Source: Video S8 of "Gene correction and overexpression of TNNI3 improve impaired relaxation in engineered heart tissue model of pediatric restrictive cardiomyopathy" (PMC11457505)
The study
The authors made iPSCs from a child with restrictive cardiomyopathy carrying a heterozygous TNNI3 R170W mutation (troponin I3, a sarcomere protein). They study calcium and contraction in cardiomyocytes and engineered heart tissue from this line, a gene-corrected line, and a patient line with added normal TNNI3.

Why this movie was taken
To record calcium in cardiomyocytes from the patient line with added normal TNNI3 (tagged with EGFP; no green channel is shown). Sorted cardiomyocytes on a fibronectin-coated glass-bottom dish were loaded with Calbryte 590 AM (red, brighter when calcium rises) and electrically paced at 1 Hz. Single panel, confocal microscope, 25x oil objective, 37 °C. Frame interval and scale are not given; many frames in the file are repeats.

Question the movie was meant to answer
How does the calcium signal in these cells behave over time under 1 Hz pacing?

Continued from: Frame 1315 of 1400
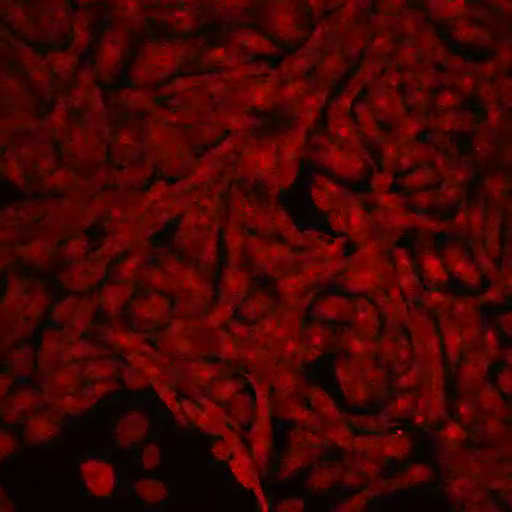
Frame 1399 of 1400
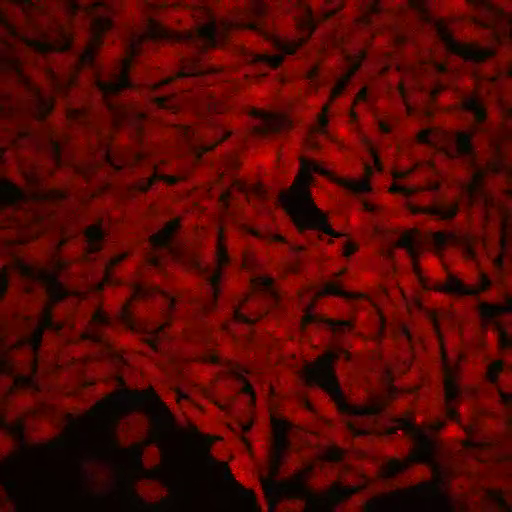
The cardiomyocytes clear the fifteenth transient, rest and release calcium a sixteenth time, so the sheet has kept one regular beat to the end, evidently following the pacing one-for-one. Calbryte 590 drops steeply, creeps to a quiet diastole, jumps to a peak comparable with earlier ones and has since lost over a third of its rise. Cells around the large gap, including a detached one, begin to brighten while the rest of the sheet is still dark, again fitting a pulse arriving mid-scan.

The odd detached cell outlasts the sheet during the fifteenth decay, then stays dim through the sixteenth peak, so its odd-beat pattern holds to the end. It still holds some calcium from each response when the next pulse arrives, so 2:1 capture through long refractoriness remains the best explanation. Both smaller cells fire again, the outer for a third consecutive beat and the inner for a fifth, which argues against fixed alternation in them and for marginal excitability or release.

The added normal TNNI3 is thus compatible with stable release and recovery at 1 Hz, but whether it speeds clearance needs the unmodified patient and corrected lines.

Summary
In paced cardiomyocytes, each action potential normally admits calcium through L-type channels, triggering larger ryanodine receptor release. SERCA and the sodium-calcium exchanger then clear it. Troponin, altered in this line, both senses and buffers this calcium.

The sheet starts at rest (frame 1) and fires 16 near-synchronous transients, evenly spaced about 90 frames apart, from frame 19 to frame 1372. If it follows every 1 Hz pulse, 90 frames are one second and the movie spans about 15.6 seconds. On that scale, Calbryte 590 reaches roughly two-thirds of its rise within 0.03 to 0.07 s, climbs more slowly to a rounded peak by about 0.17 s, falls to half by about 0.33 s and to a tenth by about 0.6 s (frames 442, 1075). Peaks and resting levels show no obvious drift. Each onset has a straight boundary across the field that shifts steadily between beats, as a pulse arriving mid-scan would produce, so it is no evidence for a wave. Three of four detached cells usually fire with the sheet without touching it, so the field probably excites them directly; the fourth responds only on odd-numbered beats.

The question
Under pacing, calcium in the sheet cycles regularly: a fast rise, a slower fall and a quiet diastole, repeated 16 times without visible alternation, extra sheet-wide release or resting build-up. Frame 1 shows rest, frame 742 an upstroke, frames 442 and 1075 late decay, and frame 1399 early decay of the last beat.

The movie answers the question clearly for rhythm and recovery, but times in seconds rest on assuming one beat per second, with no pacing marker. It cannot by itself show whether added normal TNNI3 changed clearance. In the companion recordings, also about 90 frames per beat, the signal falls to a tenth of its rise at about 43 frames after onset in the patient line and 33 in the corrected line, against about 53 here. So this field shows no obvious faster clearance, but with one field per line, and different density and brightness, that is not a test of the rescue. Contraction and EGFP are not shown here.

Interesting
1. One detached cell answers all eight odd beats and no even ones (raised at 442; dim at 1075 and 1399). It usually starts within one to three samples of the sheet but climbs more slowly, and it still holds about 15% of its gain when each even pulse arrives. This is probably 2:1 capture through long refractoriness; alternating release or a matched half-rate rhythm is possible but less likely. I am confident of the pattern, but only moderately of the cause. Test with voltage dye plus calcium dye, varying pacing rate and strength.

2. Two smaller detached cells drop occasional beats: the outer one fails on 8, 11 and 13, the inner one only on 11. Otherwise they respond fully, so excitation may be marginal without neighbours; failed release is possible. I am confident of the misses, but only moderately of the cause. Test by raising stimulus strength, and by comparing coupled cells before and after gap-junction block.

3. The large gap's edge strand and an adjacent slender cell stay bright as others recover (442, 1075). Both are brighter at rest, gain relatively less and take longer to halve (about 35 and 42 frames after onset, against 30 for the sheet). Slow removal or raised resting calcium is likely; differing cell identity or EGFP-TNNI3 level is possible. I am confident of the difference, but not the cause. Test with ratiometric calcium imaging, caffeine pulses, EGFP imaging and cardiomyocyte-marker staining of the same cells.

